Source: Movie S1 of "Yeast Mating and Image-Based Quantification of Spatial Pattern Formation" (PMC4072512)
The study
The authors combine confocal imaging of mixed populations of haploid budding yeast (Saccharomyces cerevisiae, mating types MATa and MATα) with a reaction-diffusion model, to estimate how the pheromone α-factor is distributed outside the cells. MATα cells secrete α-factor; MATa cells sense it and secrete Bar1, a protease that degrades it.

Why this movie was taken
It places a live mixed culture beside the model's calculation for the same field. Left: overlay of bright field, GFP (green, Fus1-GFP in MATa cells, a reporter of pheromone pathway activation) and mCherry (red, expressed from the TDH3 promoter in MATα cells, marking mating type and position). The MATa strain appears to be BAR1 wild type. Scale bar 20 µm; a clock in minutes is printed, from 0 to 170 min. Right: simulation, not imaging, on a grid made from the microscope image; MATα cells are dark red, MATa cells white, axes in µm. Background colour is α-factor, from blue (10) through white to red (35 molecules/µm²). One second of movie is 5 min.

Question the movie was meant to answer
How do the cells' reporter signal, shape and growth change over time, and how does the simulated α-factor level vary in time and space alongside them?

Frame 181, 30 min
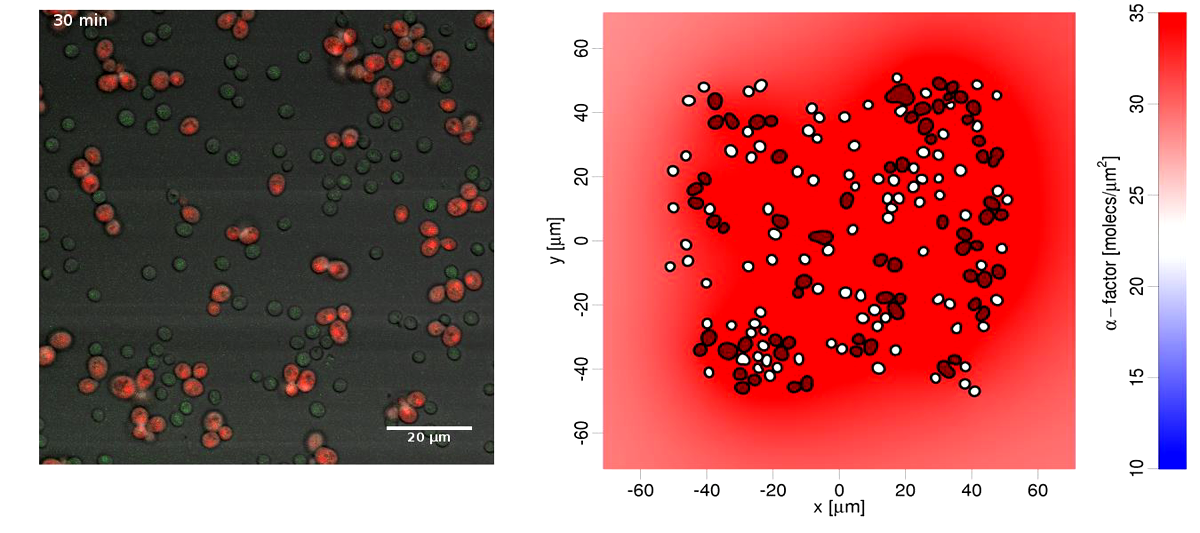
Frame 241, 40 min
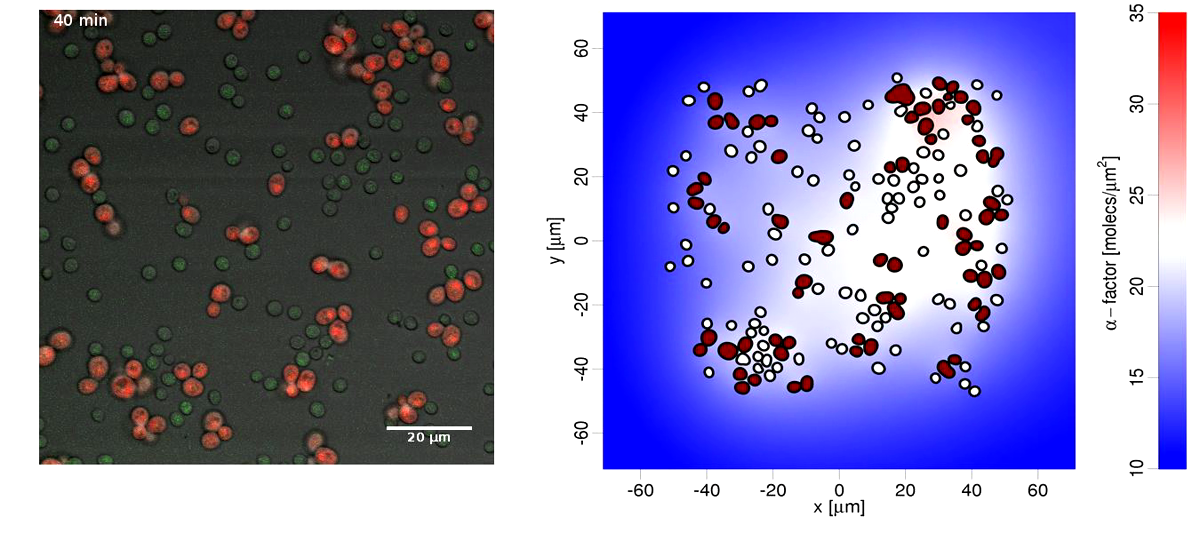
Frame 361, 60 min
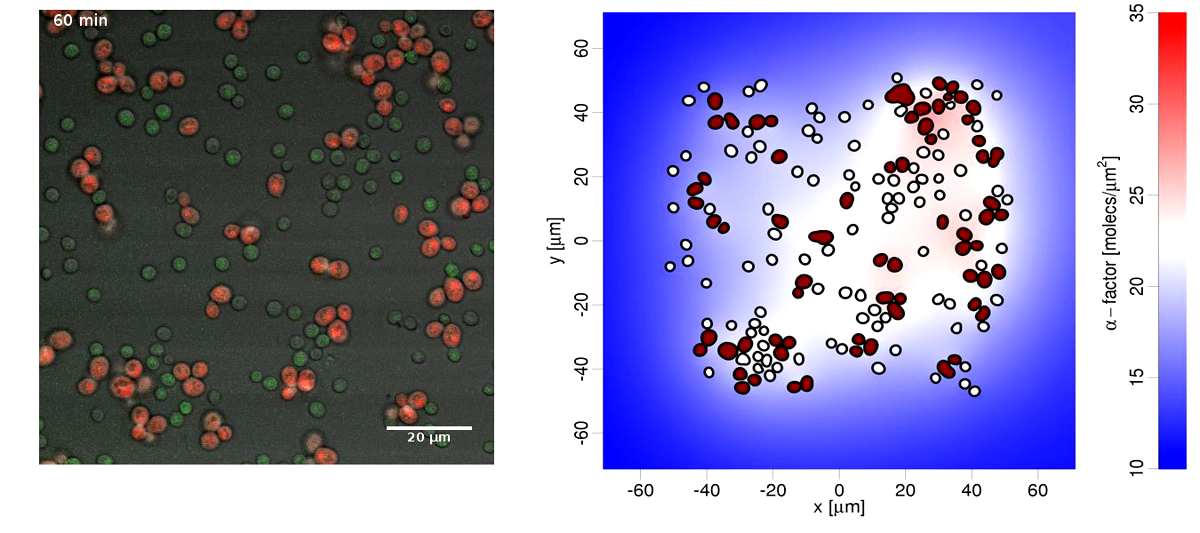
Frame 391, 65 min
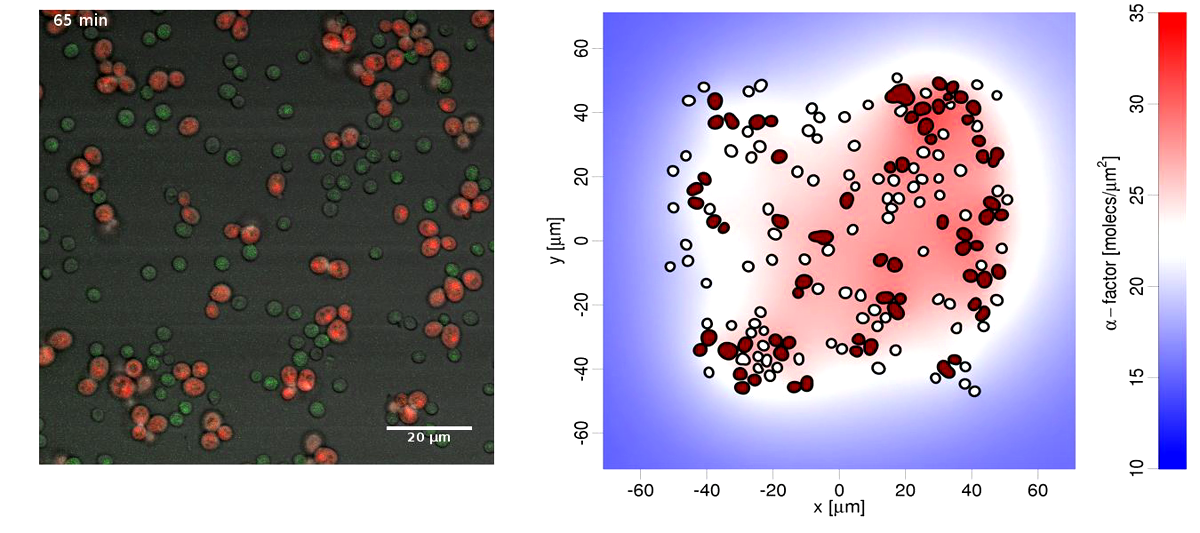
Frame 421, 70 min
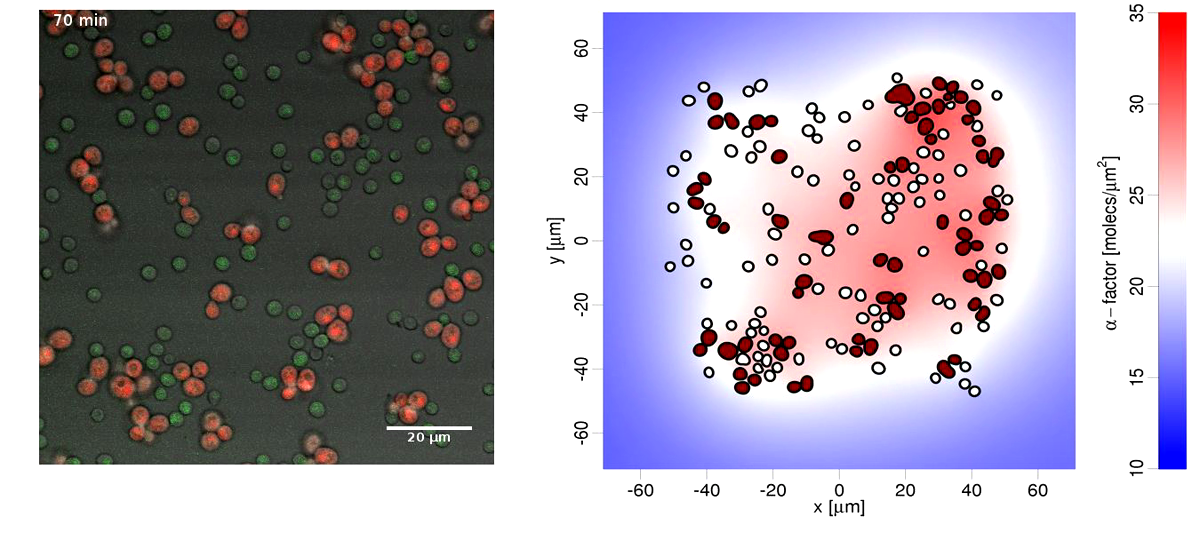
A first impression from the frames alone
Model steps alternate in sign and shrink, like negative feedback updated every 30 min. The calculated pool falls steeply at 30 min, rises at 60, falls less at 90, rises by under 0.5 at 120, and falls by about 0.1-0.2 molecules/µm² at 150, each time settling within about three minutes. Alternating, shrinking steps are what a fixed-point iteration gives when Bar1 is reset at intervals from the α-factor of the previous interval. α-factor is known to induce Bar1, so low initial Bar1 would give an overshoot, then overcorrection. The apparent oscillation may therefore come from the update interval rather than from yeast physiology; living Fus1-GFP shows no matching steps.

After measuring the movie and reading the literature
Simulated pheromone ringing comes from a built-in delay
In the one simulation shown, the calculated mating-pheromone level jumps down, up, down, up, down at half-hour spacing because the authors' model makes cells release their pheromone-destroying enzyme according to what they sensed about 30 minutes earlier, not because the calculation was refreshed every 30 minutes or because living cells were seen to oscillate.

Two limits come first. The authors' code could not be run, and only one simulation exists (1 of 1 movie). In my well-mixed reduction the published Bar1 constants do not reproduce the amplitudes; with them a 30 min reset even fits better than a delay (rms 0.135 against 0.212). The conclusion therefore rests on the paper's equations and on the shape of the edges, not on that fit.

Budding yeast MATa cells destroy alpha-factor with Bar1, and alpha-factor induces Bar1. In the calculated half of the movie the pool alternates in 5 of 5 steps: from above the scale to 13.39 at 30 min, then 18.53, 16.52, 17.18 and 16.95 molecules/µm². After the first, each step is about a third of the previous one, and the whole field shifts almost equally. The observation is confirmed, with the last two steps slightly larger than first stated.

The proposed cause was Bar1 reset every 30 min. That predicts sharp edges of constant width on the clock. Instead, 10-90% widths grow from 75 to 84, 94 and 103 s, in order in 25 of 27 blue blocks; the last three grow in 11 of 12 red blocks. Onsets are early in 4 of 4 steps. Constant-width edges of the same small amplitudes, rounded to the same colour levels, stay near 66 s. When the Bar1 ratio is left free, a delay model fits better (0.032 against 0.057), returns 29.80 min and broadens, though its edges remain 10-16 s too narrow and its ratio is 15 against the published 2.49.

Text S1 states the cause: Bar1 follows alpha-factor sensed tau earlier, with tau fitted at 29.71 min. The reader's feedback iteration is right; the update-interval explanation is not. The legend already attributes accumulation, collapse and recovery to this delay.

It does not mention the tail. It calls the recovery a steady state, yet three alternating steps follow. Figure 2 shows only 5, 35 and 150 min; Figures 1, 3, S6, S7 and S9 show no time course of alpha-factor. In the reduced model, ringing nearly vanishes when the lag is spread over one or two stages. This is inference, untested in the spatial model.

Living cells do not decide it: Fus1-GFP shows no alternation, but brightness jumps and reporter stability make that a weak test. Later work found partner responses unaltered with constitutive Bar1. Damped ringing from delayed negative feedback is well known, as is its suppression by varying delays. The finding is real, largely explained by the source, and of modest interest.

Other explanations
Bar1 reset every 30 min by the solver: for it, the right period, and a better fit than delay under published constants. Against it, monotone broadening in 25/27 and 11/12 blocks, 4/4 early onsets, the control, the freer fit and eq. 9. 0.02.
Rates refitted from images at each 30 min: for it, nothing found. Against it, the text uses one secretion rate, k0, k1 and tau, and the step ratio stays near -1/3 for 3 of 3 ratios. 0.01.
Video or colour artefact: for it, missing frames near the 90 min step. Against it, flat plateaus, equal shifts in blue and red, 3 of 4 measured edges away from the gap, rounding control negative; the codec itself was not simulated. 0.01.
Oscillation of living yeast: untested. The panel is calculation; Fus1-GFP shows no alternation but brightness jumps and GFP stability (established knowledge) could hide it.
Any continuous Bar1 dynamics: with the same mean lag (29.8 min) spread over 1, 2, 3, 5, 10, 50 stages the rebound is 0, 0.08, 0.46, 1.42, 3.0, 5.0. With published constants it is 0, 0.07, 0.36, 1.1, 2.5, 4.6. Ringing survives continuous updating with a sharp delay, not a broad lag.

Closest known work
Nearest: PMC4072512 (source, opened). Same model, delay and overshoot-collapse-recovery. Left over: the three later alternating steps, and their dependence on a sharp delay.
PMC2494610 (Maithreye 2008, passages opened): delay in negative auto-regulation gives overshoot and damped oscillation to the same steady state. Same principle, synthetic intracellular circuit.
PMC10300509 (passages opened): fast switching between two delays stabilises a system that oscillates with either delay. Agrees with ringing depending on delay spread; it also notes that distributed delays can sharpen oscillations under noise, so my result is not general.
PMC5007329 (passages opened): Bar1 induction lies above the FUS1 promoter's sensitive range and the partner response is unaltered with constitutive Bar1. Bears against physiological importance of this feedback; differs from the source in that respect.
PMC4942089 (passages opened): mating model citing the source, quasi-steady alpha-factor, no Bar1 delay in passages seen.
PMC3557793 (Jin 2011): could not be opened.

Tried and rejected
Published k0:k1, H and EC50 in the well-mixed reduction: first plateau too low, unphysical offset, delay worse than reset (0.212 against 0.135); this counts against the reduction and is reported as such. First search for MATa cells failed, redone on the saturated-red frame, 96 cells. Small-amplitude colour rounding as the cause of broadening: rejected by control. Matching Fus1-GFP to model steps: none seen, weak test. No other movie exists.

